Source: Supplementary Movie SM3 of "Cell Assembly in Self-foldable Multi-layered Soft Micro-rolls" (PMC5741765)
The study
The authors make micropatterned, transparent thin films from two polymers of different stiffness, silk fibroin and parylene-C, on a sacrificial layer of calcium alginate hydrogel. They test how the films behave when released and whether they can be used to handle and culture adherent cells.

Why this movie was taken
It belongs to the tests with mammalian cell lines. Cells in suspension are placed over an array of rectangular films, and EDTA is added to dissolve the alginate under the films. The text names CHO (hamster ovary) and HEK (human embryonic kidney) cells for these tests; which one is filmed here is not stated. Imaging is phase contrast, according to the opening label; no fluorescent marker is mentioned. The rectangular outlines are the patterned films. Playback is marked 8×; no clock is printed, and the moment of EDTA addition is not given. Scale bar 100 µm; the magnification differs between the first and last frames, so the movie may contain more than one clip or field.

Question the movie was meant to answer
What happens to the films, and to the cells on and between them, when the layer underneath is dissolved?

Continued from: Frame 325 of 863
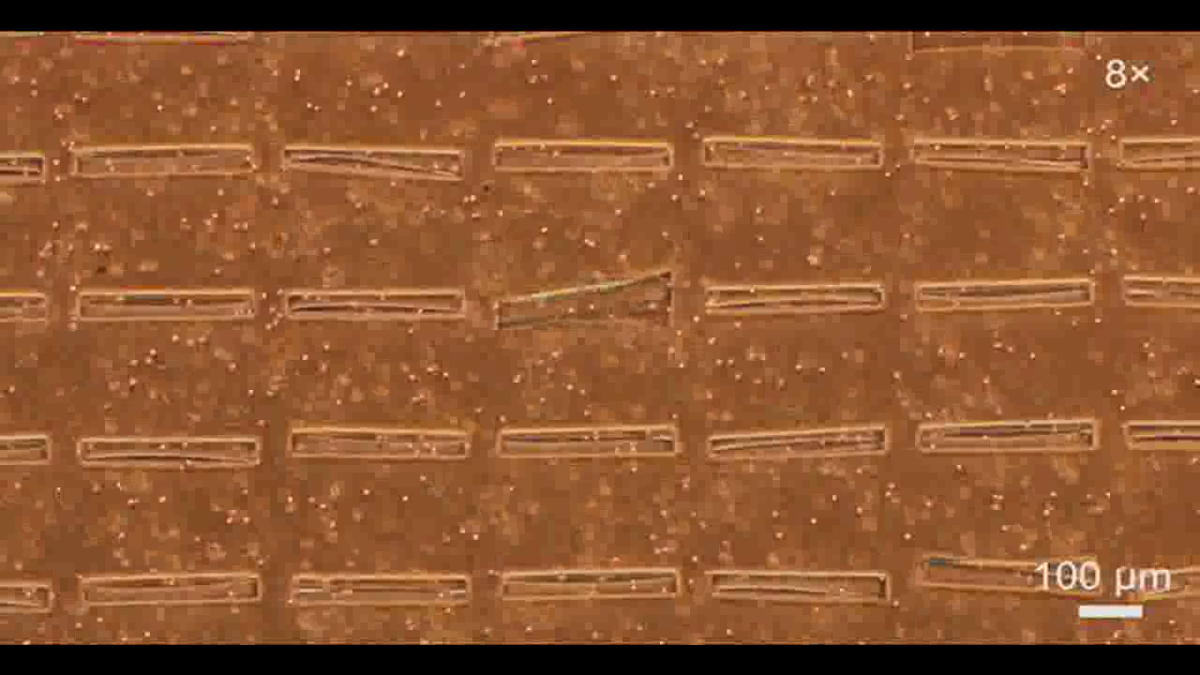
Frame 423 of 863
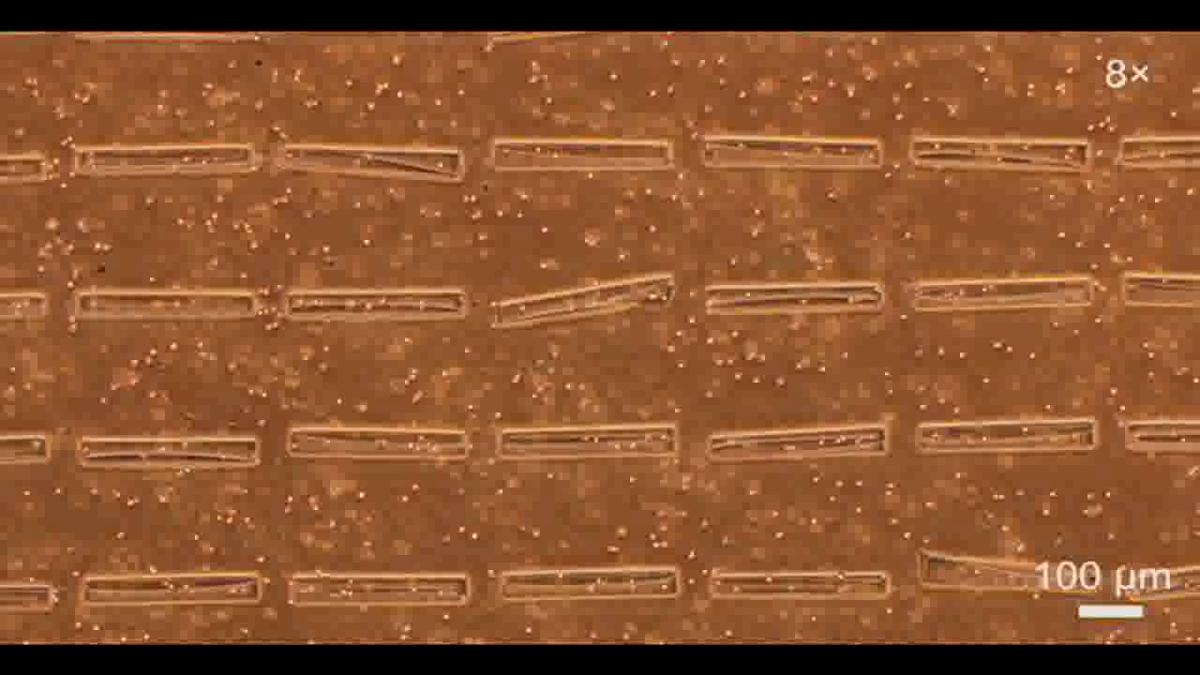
The last central film finishes rolling early in the interval and then stops, so its bilayer has probably relieved most of its bending stress and settled into a stable shape. The wide trailing end draws in to about the width of the other rolls. This quick closure fits my earlier guess that residual gel was briefly holding that end, though uneven curling remains possible. The roll stays skewed by roughly 10° to its neighbours, with a slanting inner edge, so the sheet probably wound off-axis and kept the asymmetry of its release.

The finished rolls neither tighten nor reopen. Only the lower-right film stays visibly wider at one end, perhaps restrained by remaining gel or jammed by an uneven fold.

Sharp cells in the gaps largely keep their groupings and stay round, while blurred cells above them shift. Several bright bodies in one roll also hold their places, consistent with retained cells, but focus cannot show whether they are enclosed.

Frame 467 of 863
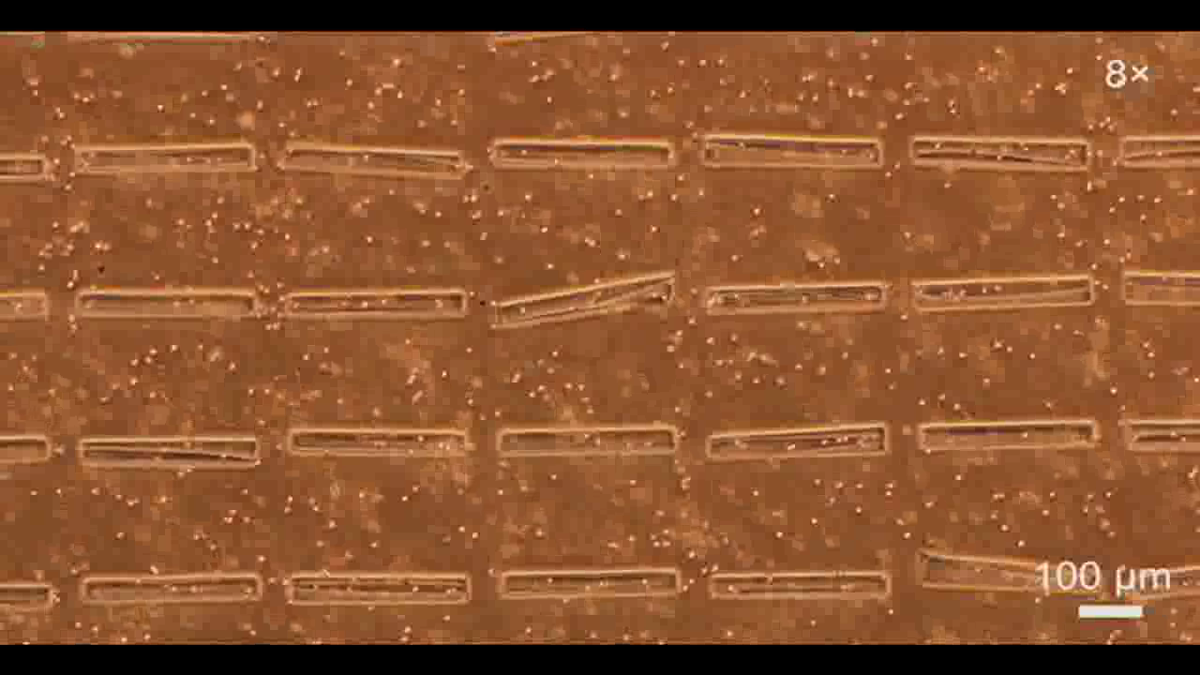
The system has reached a mechanical resting state: the bilayers have stopped curling, and neither the finished rolls nor the skewed central one changes width, length or angle. Lasting shape in still liquid fits a sheet whose bending stress has been balanced by its own stiffness, perhaps with its edges meeting. The lower-right film also stays flared at one end. With chelator present this long, a jammed or uneven fold now seems somewhat likelier than residual gel, though neither can be seen directly.

The freed rolls stay in their rows while blurred bodies, probably cells above the surface, slowly shift between them. The rolls therefore probably rest on the bottom, by weight or slight contact, below a weak residual flow. Sharp gap cells keep their groupings and remain round, showing no sign of spreading. Bright bodies along several rolls also largely keep their places, consistent with retention, but enclosure is still unproven.

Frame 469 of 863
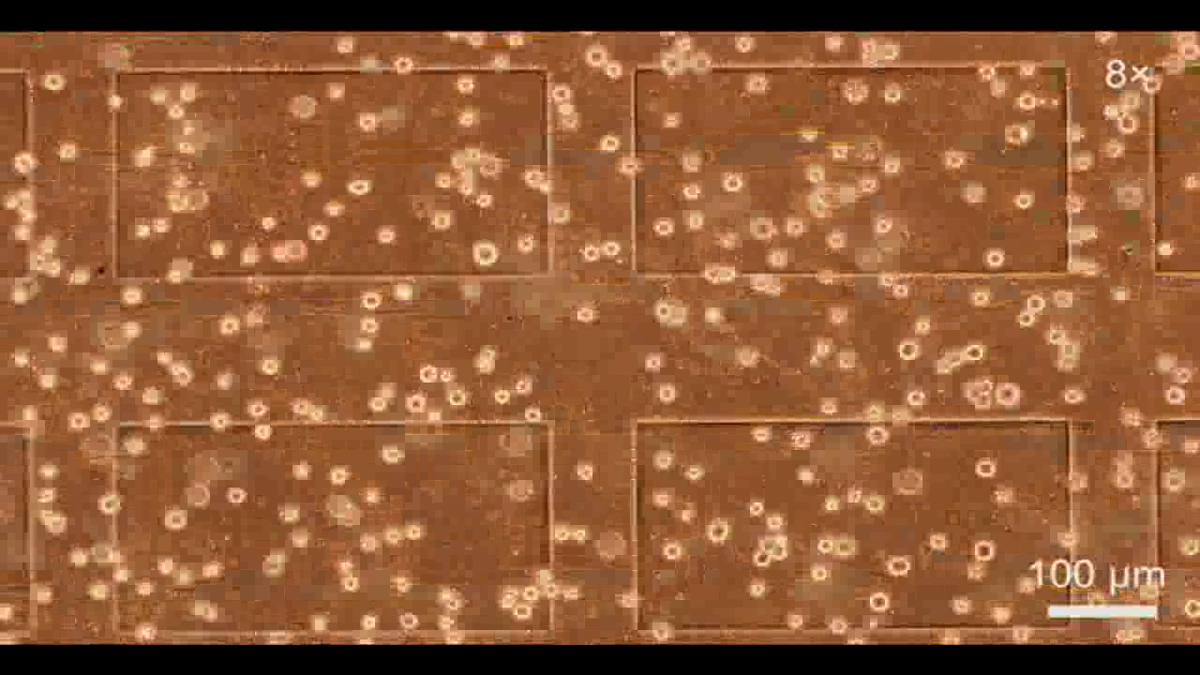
The system shown now is a separate field or preparation with the films still anchored. The rolled array is replaced at a cut by flat, unreleased rectangles, so this is not unrolling. Straight edges and regular gaps imply that calcium-crosslinked alginate still holds the silk fibroin and parylene-C layers flat, with their bending stress stored. Whether EDTA has been added here is not visible.

The cells are larger in view and clearly round, with bright phase rims and no protrusions, as expected in suspension or before firm attachment. They lie on films, in gaps and across several film borders, so they show no evident preference for film. Most are single, but a few touch or form small clumps; blurred ones probably lie at other depths.

By their scale bars, these films are about 400 by 190 µm, with the earlier proportions. The pattern may be larger, or one calibration may be off, so sizes should not be compared between clips. Closer focus on individual cells may help show whether folding encloses them.

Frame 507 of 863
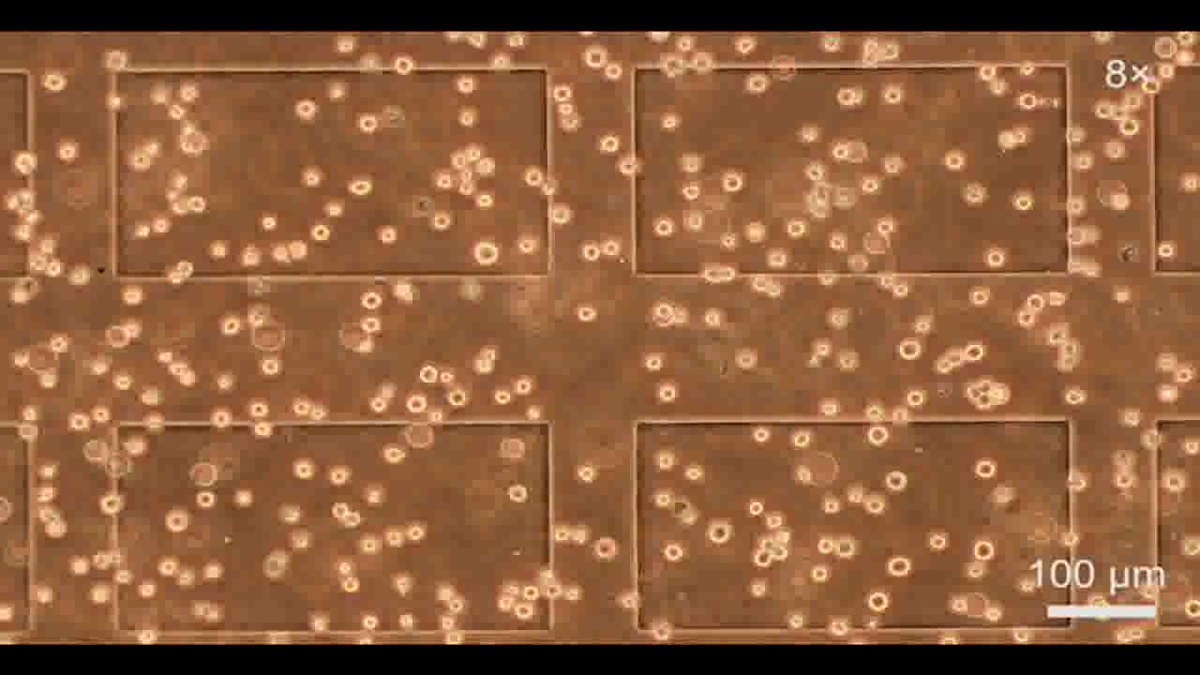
The cells are still settling out of suspension while the films stay anchored. On the lower right film, a cell that was a broad, faint ring shrinks into a small, sharp one with little sideways movement, as expected when a cell sinks into the plane of focus. Blurred cells on the upper left film and in the gap between the lower films sharpen in the same way. New faint rings appear elsewhere, probably cells arriving from higher in the liquid. Sinking was unsupported at frame 81, but this field supports it.

In the gap between the rows, a descending cell comes down against a cluster of three and ends up touching it. Some clumps can therefore form by chance landing, without cell–cell adhesion.

Cells already down keep their places and stay round, so the liquid near the surface is calm. Every film remains flat with straight edges, so the alginate still holds it, and there is no sign yet of chelator mixing in.

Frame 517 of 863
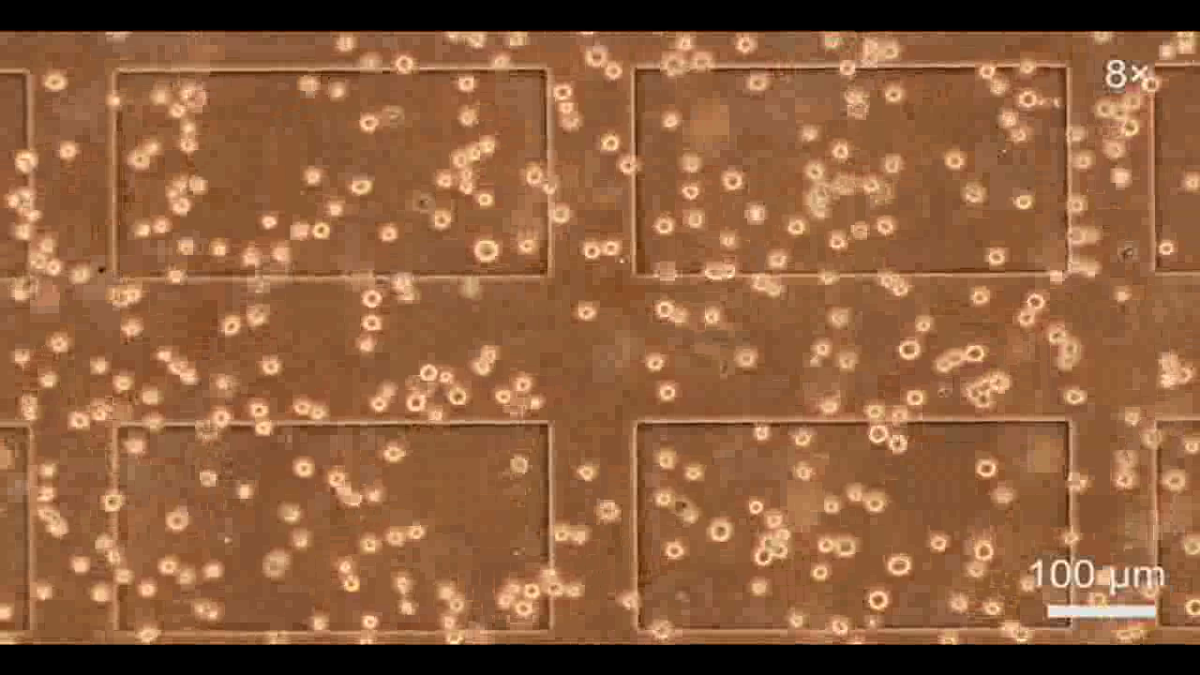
A sudden flow now seems to disturb the cell suspension, probably because liquid, perhaps EDTA, has been added. The large, faint rings of cells above the surface disappear abruptly from films and gaps, and diffuse bright patches, probably cells passing out of focus, replace them. At the same moment most settled cells jog sideways together by about 4 µm and then come almost all the way back, while film edges stay fixed. A push on the liquid that then reverses would do this, and it is unlike the gradual sharpening of sinking cells. The picture is almost frozen just beforehand, so an edit may hide part of the change and its true speed is uncertain.

Most cells already down end near their old places, as slower flow near the surface, weak attachment or both would allow. A few do not: one round cell on the lower right film is lost, and the cell that had landed against the trio in the gap leaves its position, after which a cell touches the group at a different point. That contact was therefore loose, supporting chance landing over firm adhesion.

Every film stays flat and straight-edged, so the alginate still holds; no mixing plumes confirm chelator arrival.

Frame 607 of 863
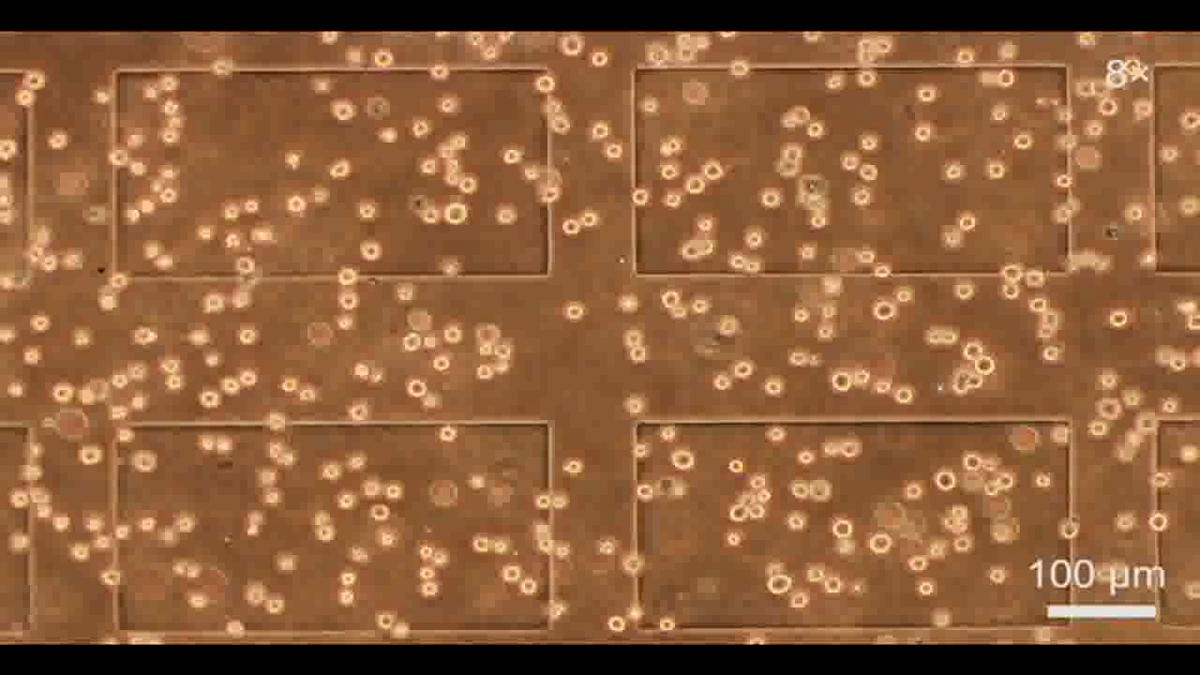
The round cells are now being pushed over the surface by a flow, while the alginate still holds the films. Twice early in the interval they jog together by about 5–7 µm and mostly return within a moment, although film edges do not move, so the liquid is being disturbed again. This strengthens my frame 517 reading of a sudden flow. Between the jolts they stay almost in place; late in the interval a small shared drift begins and grows. Recognisable groups on films and in gaps slide the same way, mostly by one to two cell diameters, while film edges and a dark speck in the gap stay fixed. Drag on cells held mainly by gravity explains this best.

The drift is uneven: in the gap above the lower right film, an arc of touching cells moves little while a neighbouring pair pulls away from it. Weak attachment or mutual shelter could hold the arc.

Cells also keep arriving from above, since large faint rings reappear early. The jolts may mark added EDTA, but no mixing plumes are visible and no film edge lifts.

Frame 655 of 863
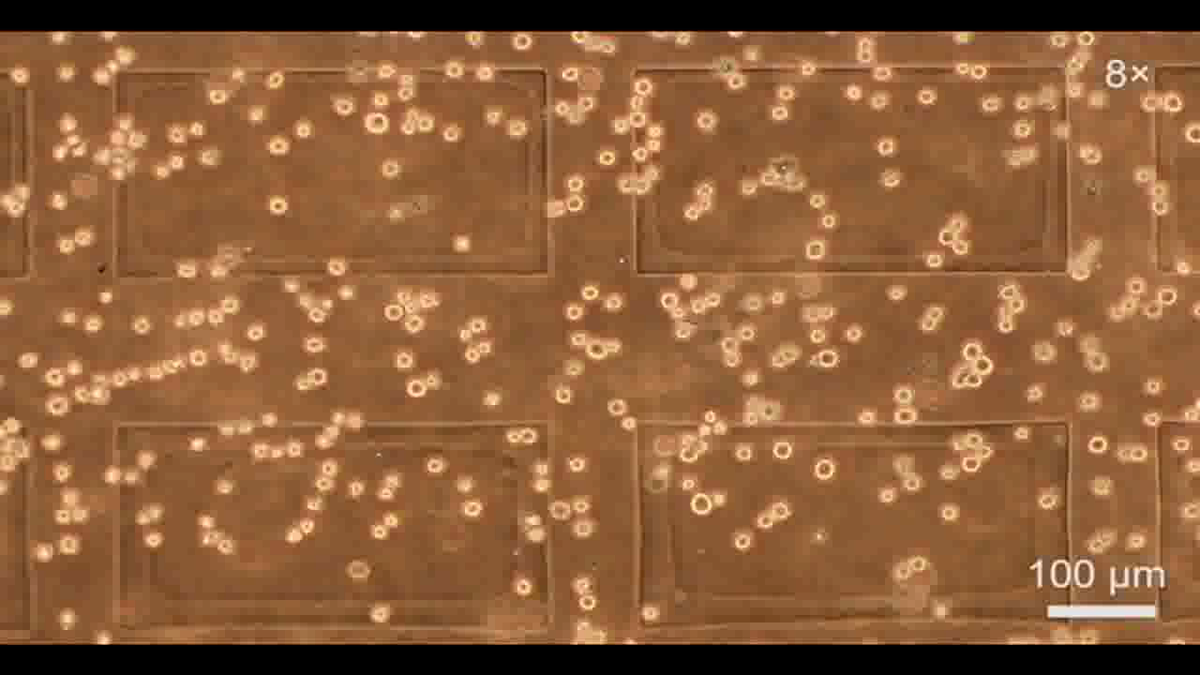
The alginate now seems to be failing from the film borders inward. A second contour appears just inside the edges about midway through the interval and deepens to roughly 15–30 µm by its end, more clearly under the lower films. It is probably a front where chelation has loosened or dissolved the gel. This supports my frame 207 guess of entry from the film edges, although a shallow bend in the film could give a similar line. The outer edges remain in register, with only slight waviness low in the field, so the central gel still anchors the sheets.

The cells drift most early, some slipping from film into gap, then slow. In the left gap, scattered round cells draw into a chain of about ten, probably gathered by converging flow and by bumping into cells that already hold to the surface. The gap probably has no gel of its own to form a groove, since the study's labelled alginate lies only under films (Supplementary Movie SM1). Many cells have left the films, so fewer remain to be caught if they roll. The arc above the lower right film still holds, which favours local attachment over mutual shelter.

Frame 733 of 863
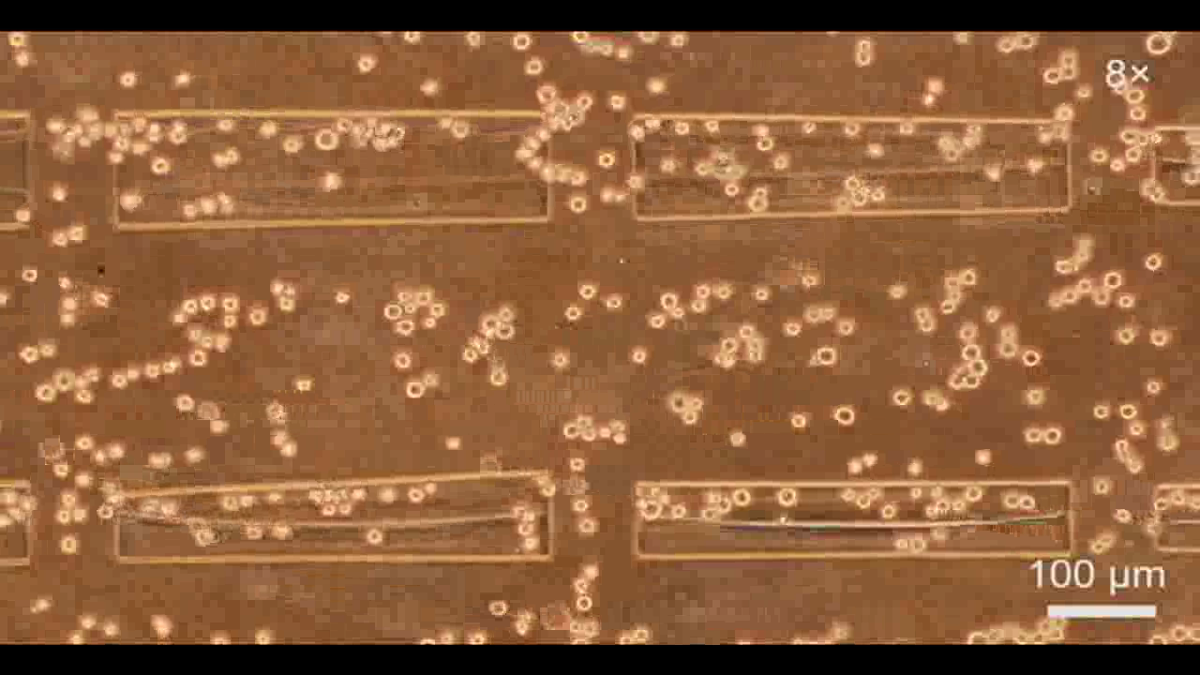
The bilayers are now released and folding around their long axes: each keeps its ~400 µm length while width falls from ~190 µm to about 65 µm in the lower right film, 65–85 µm in the skewed lower left one and 100 µm in the upper pair. The lower right film leads. Its long edges bow inward first, then the others follow. The upper films narrow while an inner contour remains visible, which supports my gel-front reading: margins probably come free and curl while the centre is still anchored.

The cells on the films are passively gathered. A recognisable row just inside the lower right film's edge moves inward about 40 µm as that edge advances, and a large cell on the film above is carried the same way, while the neighbouring trio in the gap stays put. The moving wall, not bulk flow, therefore pushes them. Flap edges now arch near the lower films' midlines with cells beside them, which favours enclosure, though some could still lie on top. A few cells lie just outside the folded edges, so capture may be incomplete.

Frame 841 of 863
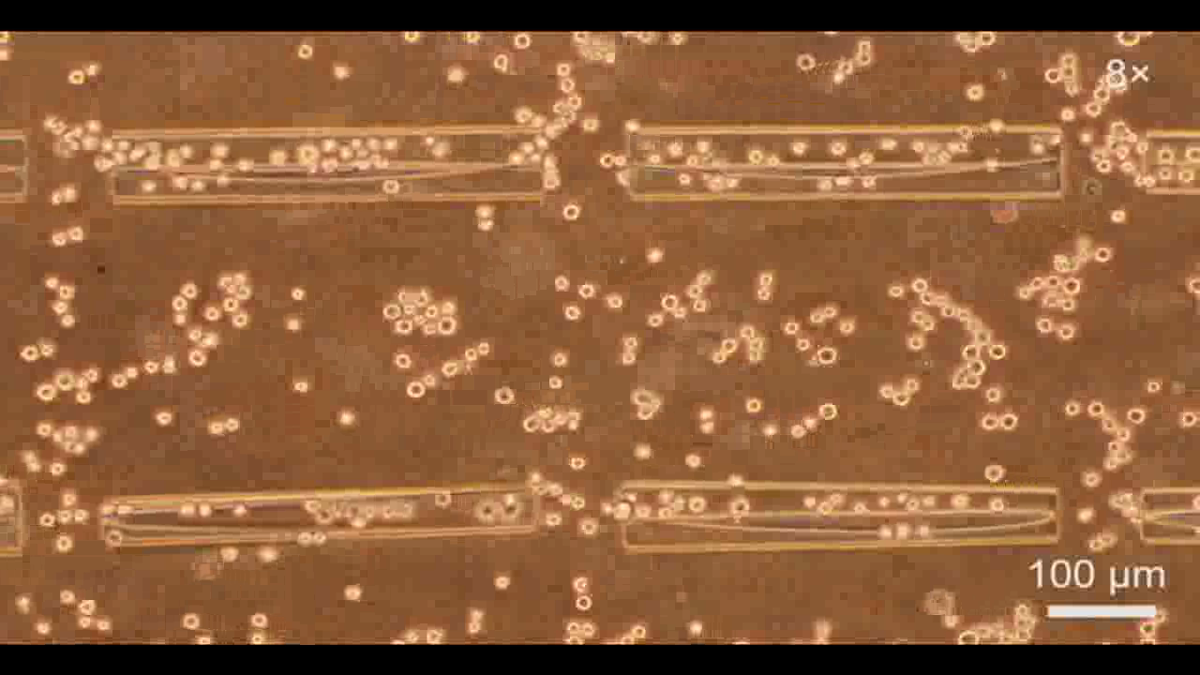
The folding now runs nearly to completion and the films come loose. The upper pair narrows early from about 100 to 65 µm, then nearly stops. The lower left film tightens to roughly 40 µm, and the lower right to about 55 µm. Fast closure followed by a plateau fits stored bilayer stress being spent. Later the folded films, most clearly the lower pair, slide about 10 µm along their length while the dark speck and neighbouring gap clusters stay put, so little alginate probably still anchors them.

Many round cells stay in rows beside the arched flap edges, consistent with capture. However, one cell seems to drift from the upper left roll's outer edge to within its outline, so it probably lies on top; position inside the outline does not prove enclosure.

In the left gap, drifting cells move up to about 40 µm, meet stationary groups and stop, building a compact cluster. Flow and chance contact explain this without active migration, and the cells remain unspread.

